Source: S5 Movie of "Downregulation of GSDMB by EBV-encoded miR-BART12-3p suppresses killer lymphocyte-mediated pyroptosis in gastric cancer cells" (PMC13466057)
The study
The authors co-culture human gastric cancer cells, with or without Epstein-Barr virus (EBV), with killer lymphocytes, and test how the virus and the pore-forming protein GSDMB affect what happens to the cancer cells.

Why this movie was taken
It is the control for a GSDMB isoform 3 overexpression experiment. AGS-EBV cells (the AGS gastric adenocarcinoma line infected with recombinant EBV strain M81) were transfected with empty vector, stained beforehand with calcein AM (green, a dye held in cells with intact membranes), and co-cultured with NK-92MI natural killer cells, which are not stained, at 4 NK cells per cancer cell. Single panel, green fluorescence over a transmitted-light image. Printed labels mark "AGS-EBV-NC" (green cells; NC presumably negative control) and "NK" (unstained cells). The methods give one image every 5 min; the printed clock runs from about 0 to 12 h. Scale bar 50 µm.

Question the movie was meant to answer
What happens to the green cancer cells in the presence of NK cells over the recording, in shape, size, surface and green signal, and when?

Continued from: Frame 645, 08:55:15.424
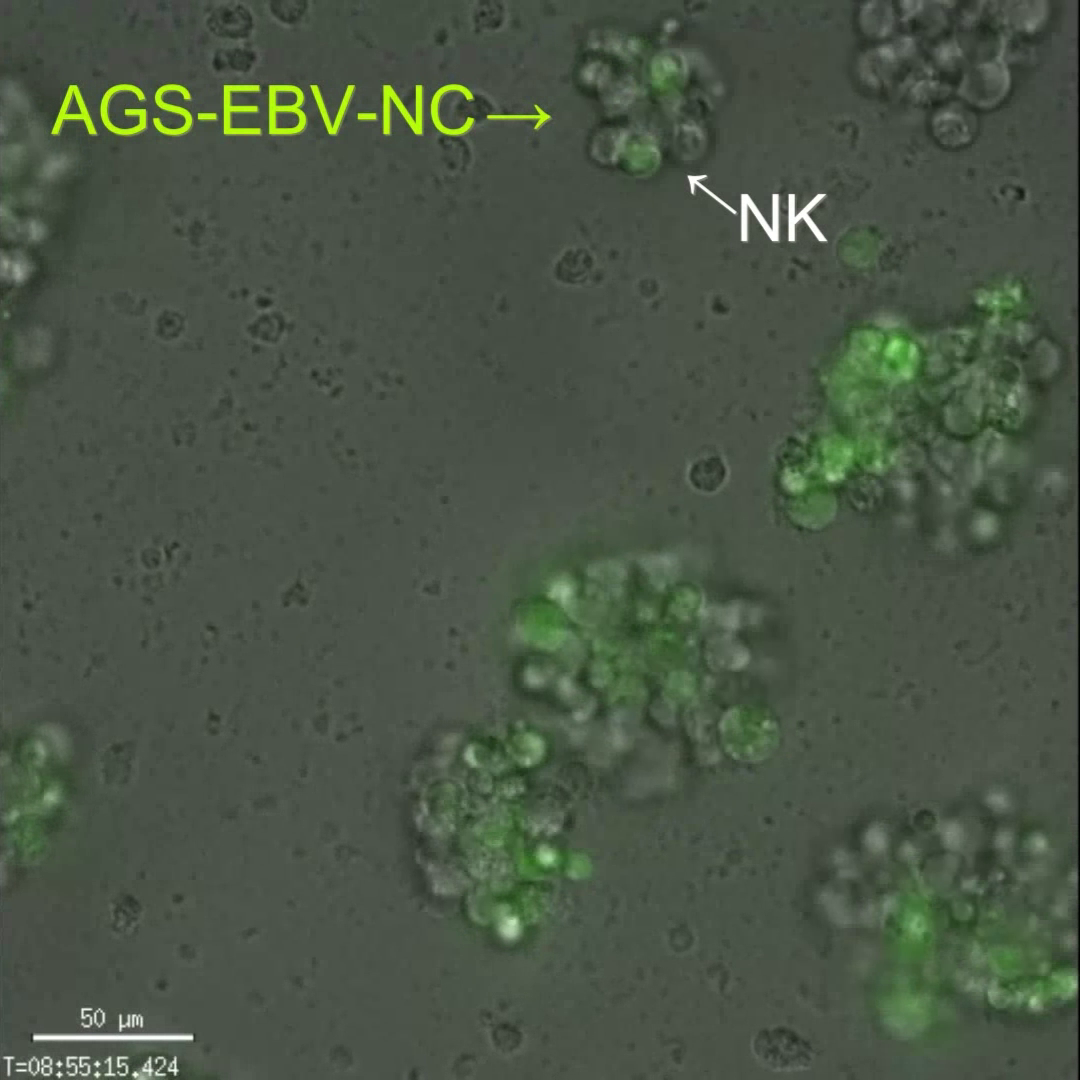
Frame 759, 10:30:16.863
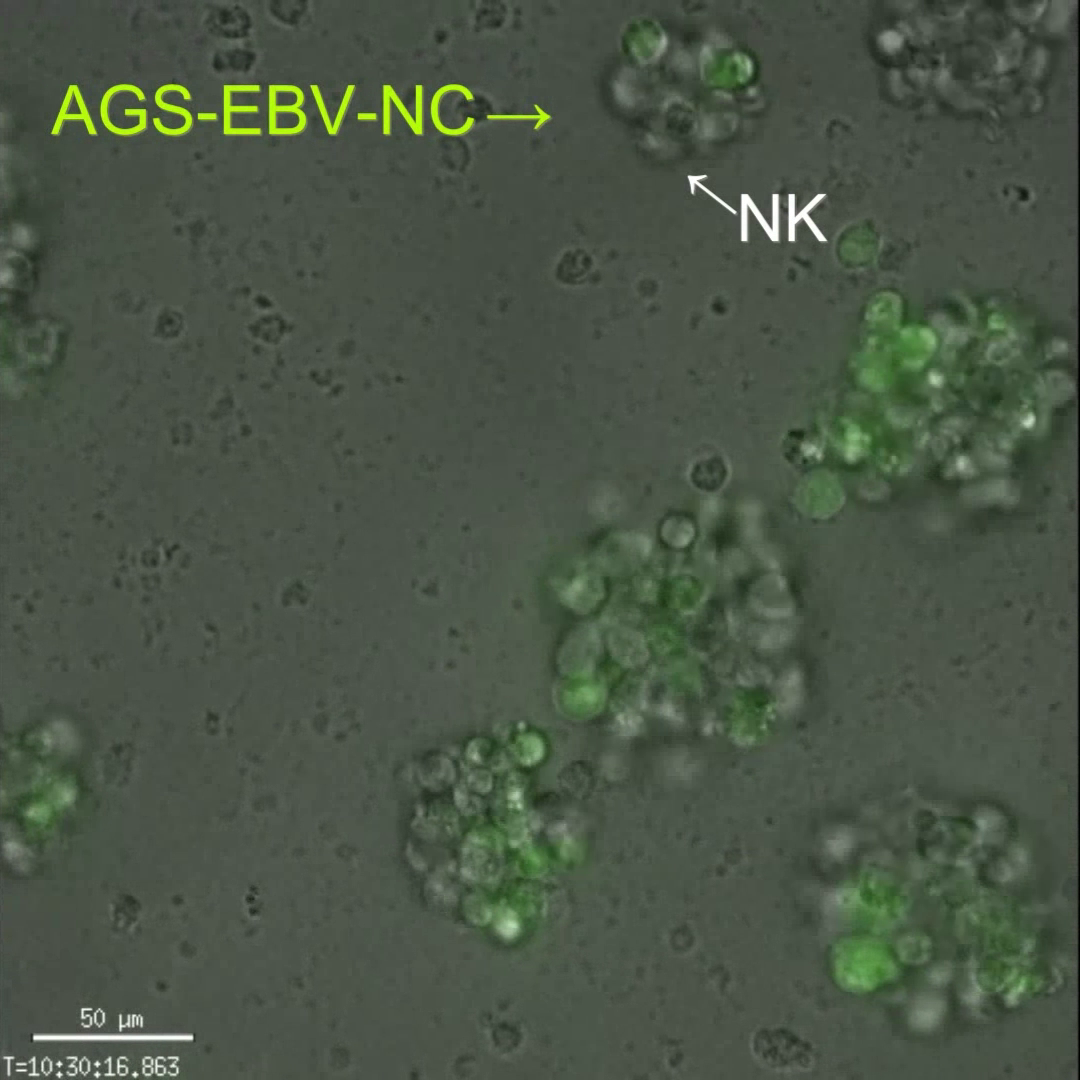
The co-culture remains in its slow phase, with one delayed break-up but no lytic burst. The mottled cell at the spheroid's edge reaches about 19.5 µm with a smooth outline by 555 minutes, turns ragged by 565 as killers draw it inward, and by 630 is a granular, calcein-bearing lump. It therefore swells slowly and then collapses with some of its dye still inside, rather than bursting. A cell leaking through a few small pores, or late apoptotic break-up of a long-damaged cell, could do this, although packing deforms it too.

The lone cell above the right-hand network and the pale body at its tip stay round without enlarging. Smooth, pale, round bodies also become distinct in the spheroid by 550 minutes; they could be swollen leaky cells or cells brought into focus.

The lower-right cluster's bright cell is sharp and strongly labelled again, so its dimming was probably focus, not leakage. NK traction and adhesion probably rotate the top group and round up the right-hand network, whose arm knot fades partly. The spheroid and lower central column have not fused.

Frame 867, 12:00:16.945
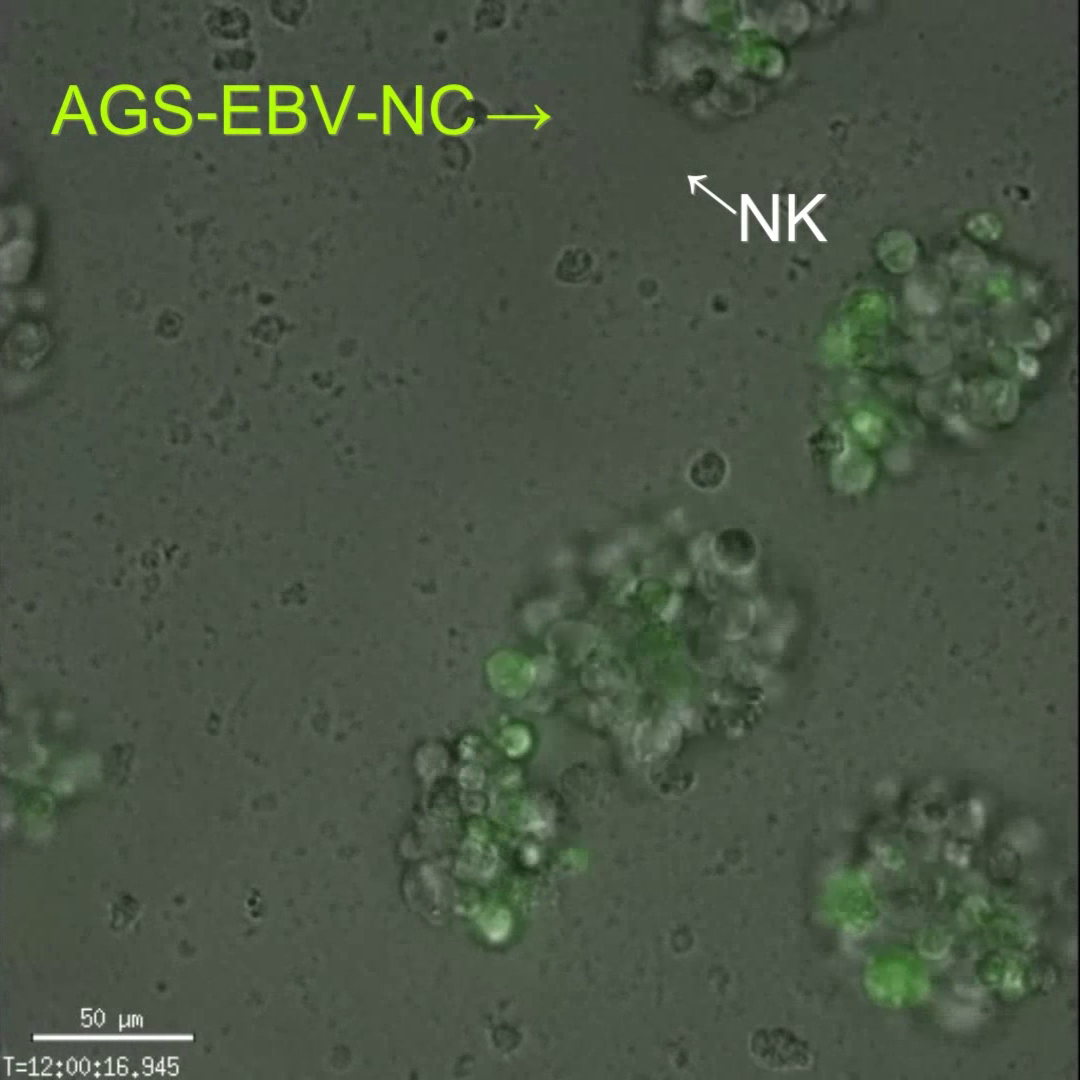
One long-damaged cancer cell now loses its membrane barrier, giving this control a clear late dye loss. The granular lump at the spheroid's lower right edge, formerly the mottled round cell, still holds calcein at 690 minutes; by 695 nearly two-thirds has gone, leaving a dark granular corpse of about the same size and in focus. This cell blebbed in the first hour, rounded up, swelled slowly, collapsed, and only then leaked within a single five-minute step. Secondary necrosis of an apoptotic cell fits the end of that course, though pores from perforin or the cell's own GSDMB cannot be excluded.

Adhesion and NK traction keep merging groups. A round labelled cell on the spheroid's left edge shifts by 660 minutes to bridge it to the lower central column, and the lone cell above the right-hand network reaches its margin after 690. Both stay smooth, as does the pale cell at that network's tip, which does not swell. The lower-right cluster's bright cell also keeps its dye, so after 12 hours killing remains incomplete, mostly by blebbing and fragmentation.

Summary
NK-92MI cells find, dock on and kill EBV-infected gastric cancer cells one target at a time, while calcein reports which membranes still hold. In the first 20 minutes the killers crawl between rounded, labelled cancer cells and gather on some of them. Break-up begins by about 30 minutes; at 35–40 minutes a large smooth cell becomes a cluster of labelled blebs, and others follow through about 2 h 15 min. This fits caspase-driven apoptosis, probably after granzyme B delivery, which the movie does not show. Most targets first break into calcein-bearing bodies that fade later, but a few lose their dye within 5–10 minutes (45–50, 85–90 and 225–235 minutes). The large cell that blebbed first rounds up again by 95 minutes, holds its dye for hours, swells slowly from about 6 h and leaks only at 690–695 minutes. From about 2 h 40 min the chains are drawn into tight mixed clusters, most of them rounded by 6–7 h, probably through NK traction and cell adhesion. Resistance is uneven: the largest cell of the right-hand network holds out until about 6.5 h. A few cells remain smooth and labelled at 12 h.

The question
The movie answers this partly. Cancer cells start round, smooth and labelled (0 min), then many become knobbly and split into small labelled bodies (40 min, 1 h 55 min, 4 h 20 min). Whole-cell size usually changes little, or falls, before break-up; one cell swells from about 16 to 19.5 µm between 6 and 9.25 h, then collapses without bursting. The field's calcein signal halves by about 2 h, when an intact large cell has dimmed by only about a fifth, so most of that early loss comes from damaged or departing cells. Scattered, mostly dim signal remains at 12 h. In the paper's companion isoform 3 recording, many cells put out smooth, dim, calcein-filled balloons within about an hour; none is clear here. Apoptotic-type death is therefore the best reading for most cells, with a minority of sudden leaks. Clustering, focus, five-minute sampling and some bleaching or dye efflux hide individual fates, and without cancer cells alone in this panel NK dependence cannot be judged.

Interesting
1. Touching cancer cells die hours apart. In the lower central group, the largest cell breaks up by 2 h 15 min while two neighbours stay bright. Targets may differ in viral state, GSDMB or caspase inhibitors, or simply in hits received; killer T cells can need several sublethal hits per target (PMC8410835). The asynchrony is fairly certain, the cause unknown. Test: track NK contacts with a granzyme B reporter, then stain the same cells for EBV and GSDMB.

2. Blebbing is not always the end. The large cell blebs at 35–55 minutes, condenses by 65, is a smooth labelled 16 µm sphere by 95, swells after 6 h and leaks at 695. The re-rounding and swelling are clear; that it is one cell throughout is probable. Membrane repair after sublethal hits, or a stalled apoptosis with few pores, could explain it. Test: z-stacks with calcium, caspase-3 and ESCRT-III reporters.

3. The co-culture compacts into mixed spheroids. This is clear, but NK traction versus cancer cell adhesion is not. Packing might aid contact or shelter inner targets. Test: cancer cells alone, and NK cells with blocked LFA-1 or actomyosin inhibited.

